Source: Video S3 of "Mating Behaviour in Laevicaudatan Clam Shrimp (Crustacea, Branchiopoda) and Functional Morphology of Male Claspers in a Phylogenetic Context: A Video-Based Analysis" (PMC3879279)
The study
The authors film living clam shrimp, Lynceus brachyurus, collected from temporary ponds in Denmark and kept in small dishes or glass bowls. They study mating behaviour and how the male claspers work. The claspers are the modified first pair of trunk limbs; each has a 'hand', a movable 'finger', a larger palp and a smaller palp.

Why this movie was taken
It gives close-up views of a male attached to a female's bivalved carapace. The animals are wild-collected and unstained, so colours are natural or due to lighting and there are no fluorescent markers. It is ordinary colour video, single panel, and the framing differs between the first and last frames, so it probably contains more than one shot. The tapes were sampled at 25 frames per second; the playback speed of this file is not stated. No clock or scale bar; the authors could not add scale bars to captured frames.

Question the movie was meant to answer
How are the clasper parts placed at the female's carapace margin, and what do the bodies and limbs of the two animals do during pairing?

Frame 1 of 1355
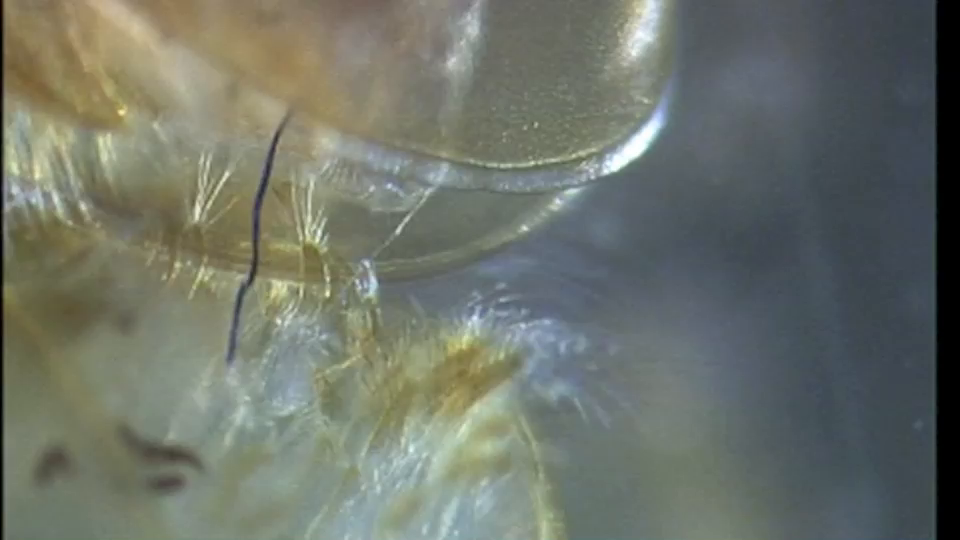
A male and female *Lynceus brachyurus* are paired, with the male probably the setose animal pressed against the free edge of his mate's shell. Her body sits inside a hinged, bivalved carapace, which seems to be the smooth, translucent structure above: two curved valve margins are visible with a gap between them, and orange-brown soft tissue shows through the cuticle.

In clam shrimp generally, the trunk limbs beat to drive water through the carapace for swimming, feeding and gas exchange. In males the first pair is modified into claspers, whose movable finger closes against the hand to pinch a valve margin. The setose palps probably help him sense or position that edge. Holding on keeps the male with a swimming female until eggs can be fertilised, so the film asks where each part sits and what both animals' limbs do meanwhile.

At this moment contact looks established. Fans of stiff setae stand along the valve margin, plausibly on the clasper palps, and a denser setal brush lies just outside it. The hand and finger cannot be separated with confidence. Softly blurred arcs of fine setae beside the brush suggest beating limbs, but a single frame cannot show movement. The dark strand across the margin is probably a foreign fibre rather than part of either animal.

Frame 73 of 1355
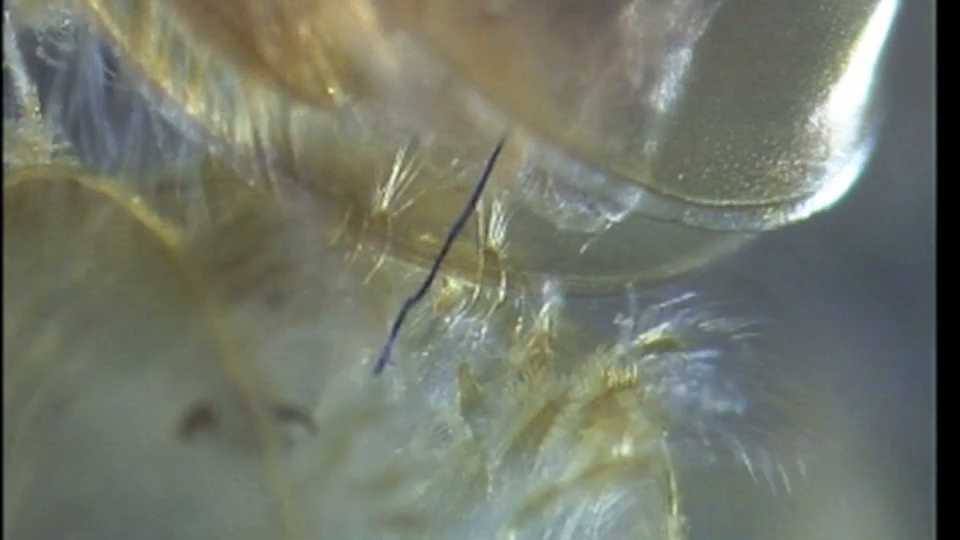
The male's hold on the female stays fixed while limbs beside it keep beating, so gripping and stroking appear to be separate tasks. The two fans of stiff setae, plausibly his palps, keep their spacing and place on her valve margin as the whole pair drifts across the view. That fits a sustained grip by muscle tension or interlocked cuticle, though the finger and hand remain hidden.

Just outside her shell, the setose limbs repeatedly gather into a compact brush and then reach out with setae splayed, which supports the earlier guess of beating. In branchiopods, spread setae make a limb act as a paddle, and folding them lowers drag on the return. Here the strokes probably drive water for respiration, feeding or swimming. The dark curved marks within his body change shape and visibility over the same interval, so they are probably moving internal or limb parts of uncertain identity. The female shows no clear attempt to dislodge him.

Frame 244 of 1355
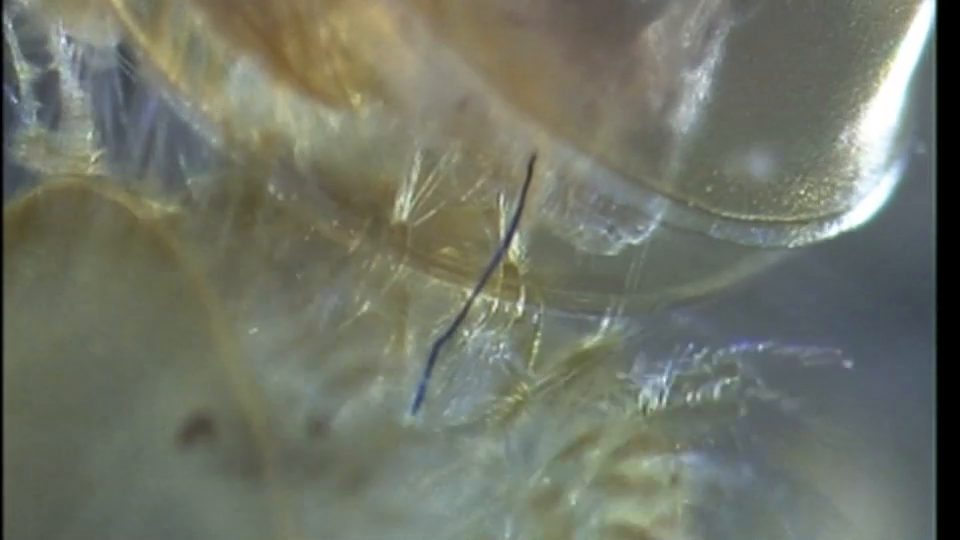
The clasp holds through at least about twenty further limb strokes without visible slipping or regripping. The two setal fans, still plausibly the male's palps, move with the female's valve margin whenever the pair shifts, so clasper and shell travel as one unit. Her two valve edges keep roughly the same overlap, giving no sign that she clamps shut or opens wide against him.

The limbs outside her shell alternate between long, reaching tips and a compact brush in a regular beat. The cycle repeats about every 7.7 frames, or about 4.9 if the frame spacing hides some strokes, which is 3 to 5 strokes per second if the film plays at 25 frames per second. The dark foreign fibre pivots around its upper end, apparently foreshortening and recovering, as if pushed by limb contact or the water they drive; the gripped parts do not swing with it.

An extra dark curved mark in the male darkens with the same rhythm, strongest when the brush is compact (for example 88, 103, 118, 133 and 148). That favours a part of the limbs, or something they move, over a fixed internal organ, whereas a neighbouring mark stays nearly fixed and may be something else. Such strokes probably serve ventilation or swimming during pairing.

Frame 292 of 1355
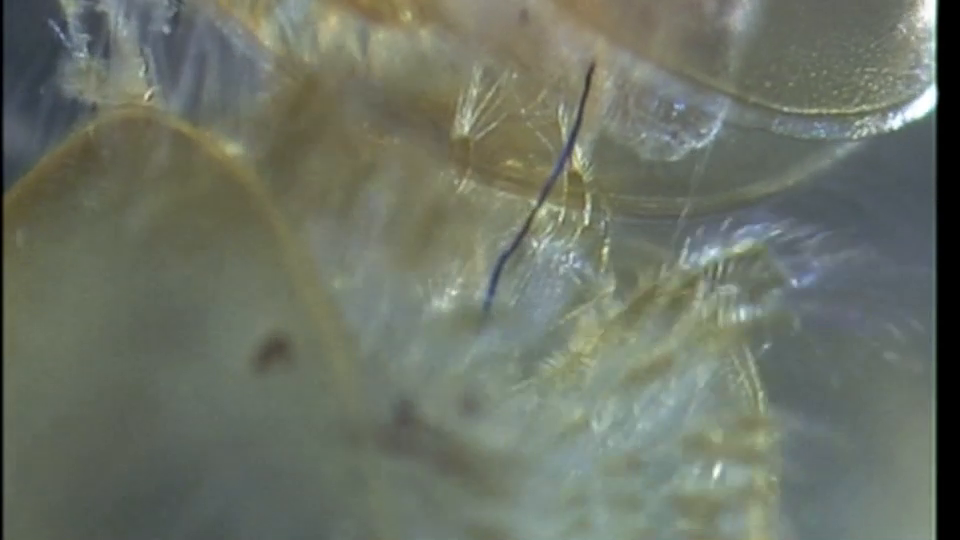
The male keeps hold of the female while his nearby limbs go through at least six strokes. Both animals shift together by about the same amount, and the two setal fans, still plausibly clasper palps, stay at the same place on her valve margin. The clasper therefore seems to resist both this movement and any recoil from his strokes, though the finger and hand remain hidden.

Near frames 244, 259, 274 and 283 the limbs reach out with setae splayed close beneath her shell; near 256, 271 and 280 they are drawn in, so the regular fast beat continues. The extended limbs carry regular setal combs, stacked in more than one row, probably successive limbs or limb branches. Branchiopod trunk limbs usually beat in a metachronal wave, but these frames do not resolve one.

The variable dark streak is strongest in drawn-in phases, strengthening its link to limb movement. Its steady neighbour travels with the smooth dome. In another clip of this study, a clasped male of similar posture presents one of his two carapace valves as just such a dome, so the dome is probably a valve and the mark something on or behind it, its identity open.

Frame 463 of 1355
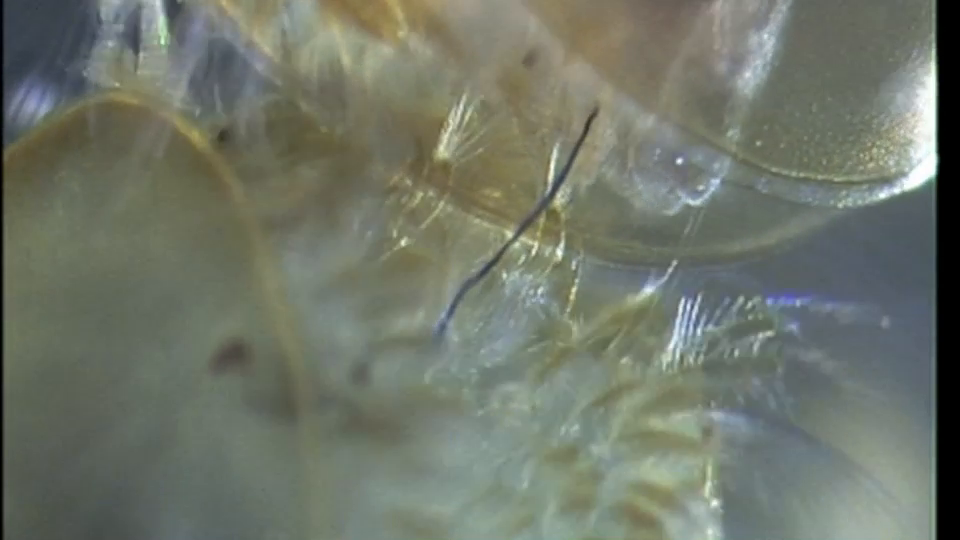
The male's grip now survives a slight turn of the whole pair. Between about frames 367 and 409, the line joining the two setal fans on the female's margin turns by about 6 degrees, and the fans swing by about 9 degrees relative to the mark in the male's smooth dome. The fans, still plausibly his palps, keep their spacing, and their distance from the dome mark hardly changes. The clasp therefore seems to resist this small twist as well as the drift seen earlier. The turn could come from limb thrust or from the animals settling in the dish; these frames cannot separate the two.

His limbs keep changing posture in the same fast rhythm. They extend with setal combs splayed at 337, 367, 403 and 463, and are gathered at 319, 349, 385 and 445. Each pair of views is separated by several strokes, so no pause is implied.

The variable dark streak is strong in the gathered views and pale in the extended ones, further supporting a moving limb part. The neighbouring mark stays fixed relative to the dome, as expected of something on or behind a carapace valve.

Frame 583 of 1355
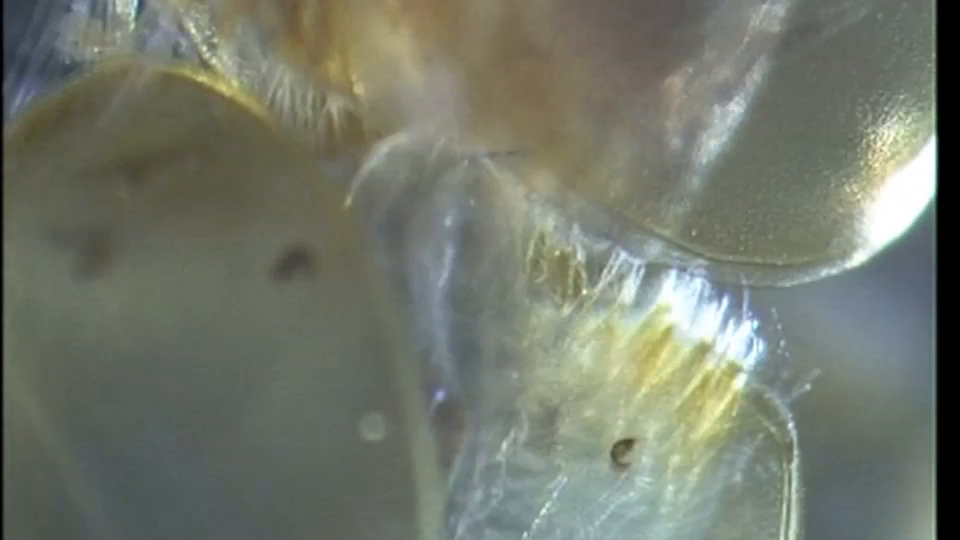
Until about frame 571 the male keeps beating his limbs while his grip holds. The limbs reach out with setal combs splayed near 463, 493, 523 and 565, and are drawn in near 475, 505, 541 and 562, while the two fans, plausibly clasper palps, stay on the female's valve margin. The dark streak is sharp in the drawn-in views and pale in the extended ones, so it keeps its link to the stroke. The female's pale scalloped lobe, hanging between her valve edges, stays almost still meanwhile.

The arrangement then changes quickly but continuously, within about ten frames. At 577 the setae bunch, and by 580 a row of stiff, pale-tipped setae is packed close against her shell while a rounded translucent body rises beside the male's dome. Both fans are still on her margin at 580; by 583 the rounded body has spread across them. The fans are therefore covered as the animals roll together, which gives no sign of release. The rounded body resembles the smooth, bulbous free clasper hand of another filmed male, but it could be his head.

The packed limbs lie behind a thin curved edge, probably the margin of his other carapace valve. A second, diffuse mark now shows through the dome.

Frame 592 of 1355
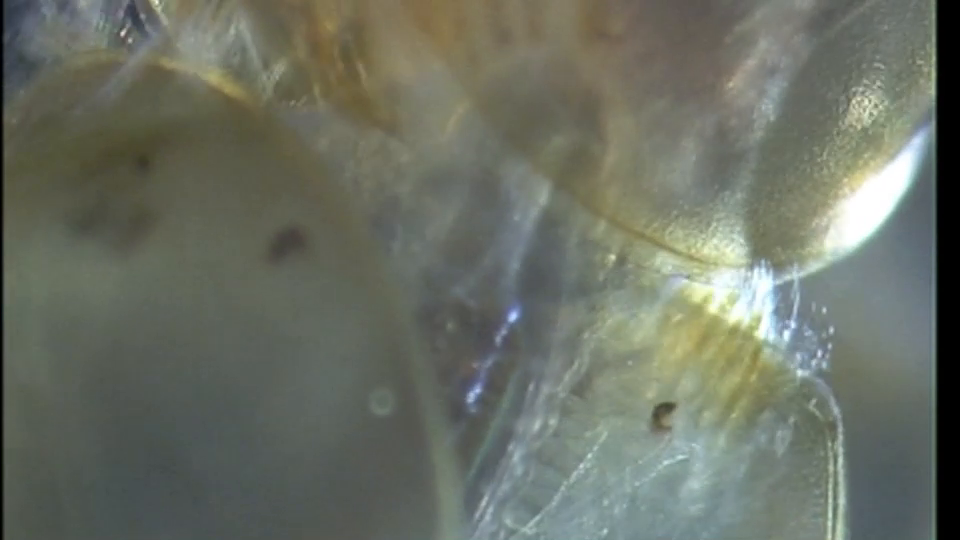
The male's setose parts shift against the female's shell while keeping contact, more like a pressing or repositioning move than a beat. The packed setae first rise toward her valve margin (583 to 585), pause, then jump along it by 591. At 592 their bunched tips meet or overlap the edge. Her margin also tilts more steeply, so the female probably rolled slightly.

The dark C-shaped mark and thin curved edge travel with this brush, whereas the smooth dome barely moves. If dome and edge are his two valves, they are shifting relative to each other, as valves on a flexing body could. The mark keeps its place among the moving parts, so here it does not behave like a beating limb part. No clasper finger is visible.

Meanwhile the translucent lobe beside the dome fades, and a rounded shape shows through her valve. It may be the lobe or a limb passing behind the shell, or merely a change in overlap.

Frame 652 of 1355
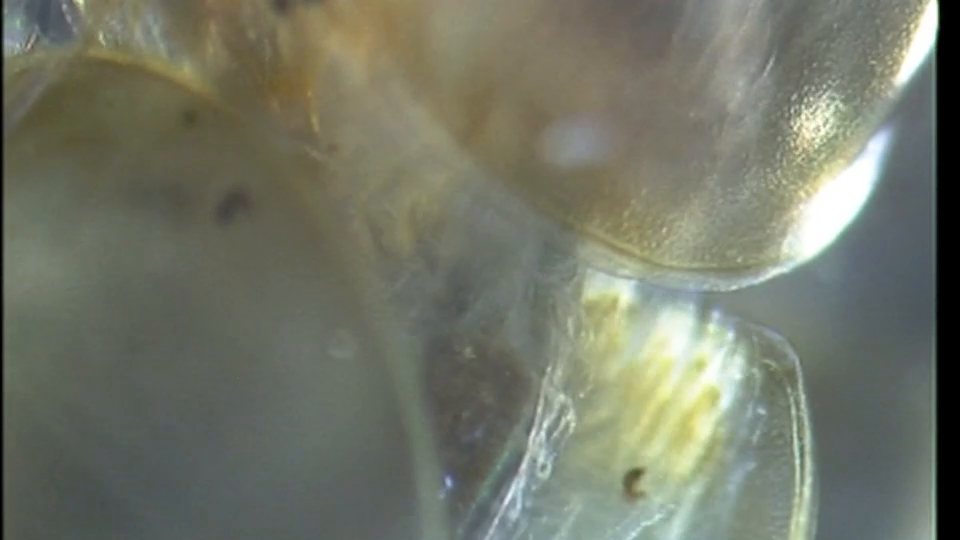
The male pulls his brush of stiff setae back from the female's shell, yet the animals stay together. At 592 the tips overlap her valve margin. By 602 they only just reach it, and by 612 a clear gap separates them. The brush comes close again around 622 to 642, then stands off at 652, so it seems to touch intermittently and is unlikely to be the main hold.

The C-shaped mark retreats with the brush, moving deeper behind the thin curved edge while that edge approaches her margin. Brush and edge are therefore separate parts, which favours setose limbs sliding within the male's own carapace. The withdrawal could be limb retraction or a small body movement, perhaps to ventilate or reposition.

A rounded grey shape showing through her valve goes and returns, supporting a moving limb part over a fixed organ, though its owner is uncertain. Her margin never gapes visibly, and the true grip remains out of view.

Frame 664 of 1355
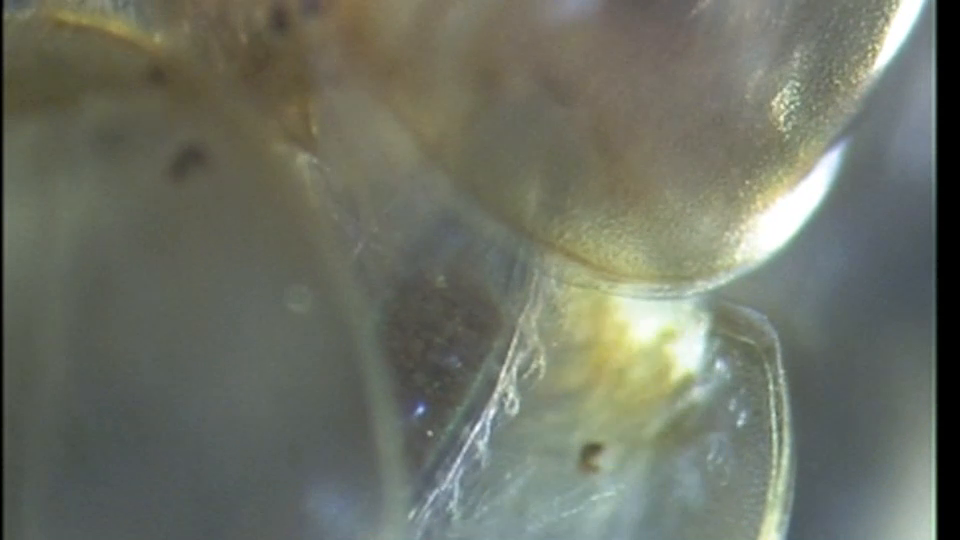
The male brings his setose limbs back against the female's shell, bunching them as he does so. At 652 a narrow gap separates most of the setae from her valve margin. The tips close on it through 654 to 660, and by 664 they form a short, dense tuft abutting or overlapping the edge. The brush has probably flexed or rotated partly out of the focal plane, since setae themselves do not contract. This repeats the earlier approach-and-withdraw pattern, so it fits a limb stroke or exploratory contact better than a new clasp.

The fastest shift comes after 660, when the smooth dome and the speckled tissue beside it move toward the female, by unequal amounts. The pair therefore flexes at its contacts but stays together. The C-shaped mark also nears her margin, yet now lies clear of the shortened tuft, so it is probably not part of the setae. Neither hand nor finger is distinguishable.

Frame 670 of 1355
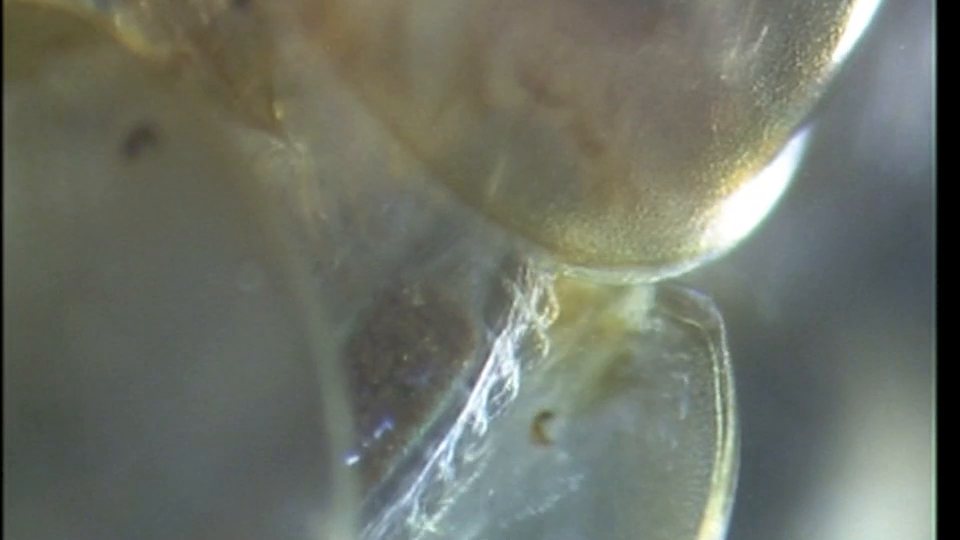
The male's setose tuft retreats from the female's shell again while the pair stays linked. At 664 the tuft is broad at her valve margin; by 666 it has narrowed, and by 669 only a slender strip reaches the edge. This fits the return phase of a limb stroke, the tuft folding or sliding behind the thin curved edge, although a change in light angle could account for some of its fading.

The female's shell, the male's dome, the thin edge and the C-shaped mark all shift together by similar amounts. The joint flexing after 660 has therefore given way to shared movement, suggesting that a hidden clasp still couples them.

The speckled tissue behaves differently, sliding away from her margin relative to its neighbours, while the fringe of fine setae beside it broadens and becomes more distinct. It probably belongs to a moving limb or its base. These opposite changes could reflect limbs at different stroke phases, but no travelling wave is resolved.

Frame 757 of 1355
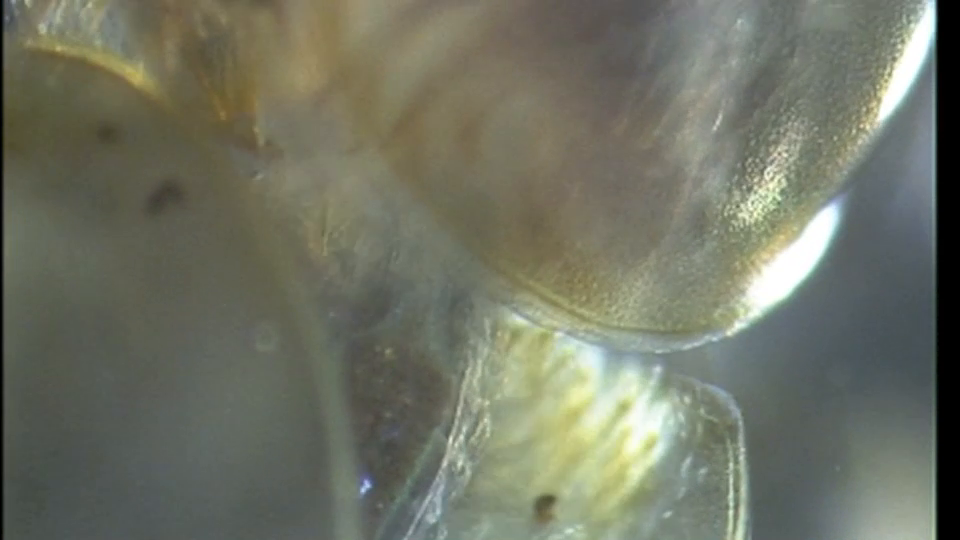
The male's setose tuft keeps swinging in and out of view while the pair holds together, and the movement settles into a slow, fairly regular cycle. The tuft is broad near 682, 700, 730 and 757 and reduced near 688, 712 and 742. After 700 the cycle lasts about 27 to 30 frames, roughly a second if played at 25 frames per second. This is several times slower than his limb beat before the animals rolled together, and no fast beat can be detected in the tuft now. He may have slowed or held those limbs, or a different rhythm may be moving the tuft.

The female is a likely source. The rounded grey shape behind her valve comes and goes at much the same tempo: it shows at 670, 712 and 742 while the tuft is small, and is lost at 700 and 757 when the tuft is broad. Her own trunk limbs moving inside the shell would do this and could rock the pair, although one limb passing behind her valve could look similar.

By 757 her shell, the thin edge and the C-shaped mark have moved by similar amounts, again consistent with a hidden clasp. The mark also changes from a crescent to a compact blob, probably by rotation or overlap. The tuft's coarse parallel streaks lie behind clear cuticle, so I cannot exclude that some are muscle rather than setae.

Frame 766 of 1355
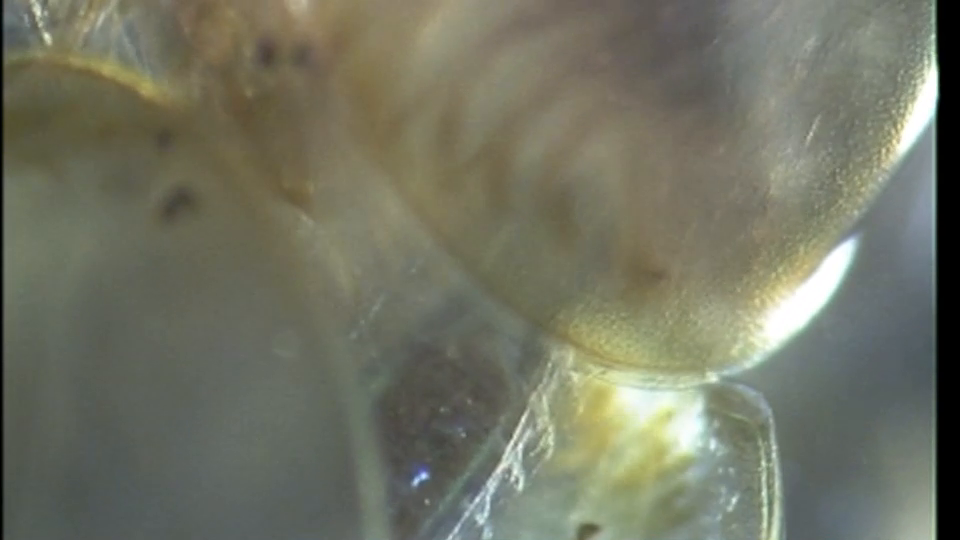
The pair shifts as a whole while a head probably nods further into view between the dome and the female's shell. Two dark spots side by side enter within the orange-brown tissue from 759 and descend by 766, above a tapering tip that could be a rostrum. Paired eyes above a rostrum fit *Lynceus*, but I cannot tell whose head this is. The spots are better eye candidates than the marks in the dome, which slide relative to each other and so probably lie at different depths.

The head moves further than the female's valve, so it flexes relative to her shell. Her margin also settles slightly over the clear edge of the lower structure, while its yellowish streaks blur and shorten, through overlap or limb movement. Her valve's sheen fades by 765, suggesting a slight roll, and curved bands beneath become clearer, plausibly serial trunk limbs. Nothing separates, so the pairing persists, although the clasp itself stays hidden.

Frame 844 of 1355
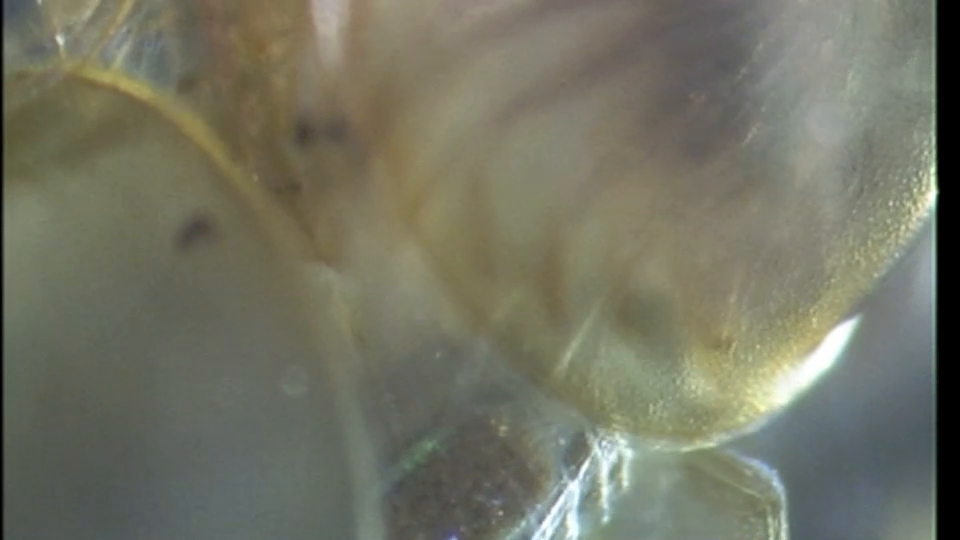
The female keeps rocking against a partner that stays coupled to her, while his nearby setose tuft probably continues its beat. Her valve tip, the paired-eyed head and the clear-edged structure below descend by broadly similar amounts, mostly after 805, whereas the dome moves less. Her shell therefore slides past the dome, and the head now travels with it, unlike the extra nod before 766. This makes the head more likely hers, though overlap could mislead.

The streaked tuft is broad at 779 and 805, slightly reduced at 792, then shrinks through 818 and 831 until almost gone at 844. As it goes, the rounded grey shape returns behind her valve and fine straight streaks sharpen beside it. This repeats the earlier alternation, and suggests a setose limb passing behind her valve, perhaps reaching inside her carapace. Her valve's sheen brightens at 779 and 805, so slight rolling may also contribute. The pale fringe beside the speckled tissue brightens and splays by 844. The grip itself remains hidden.

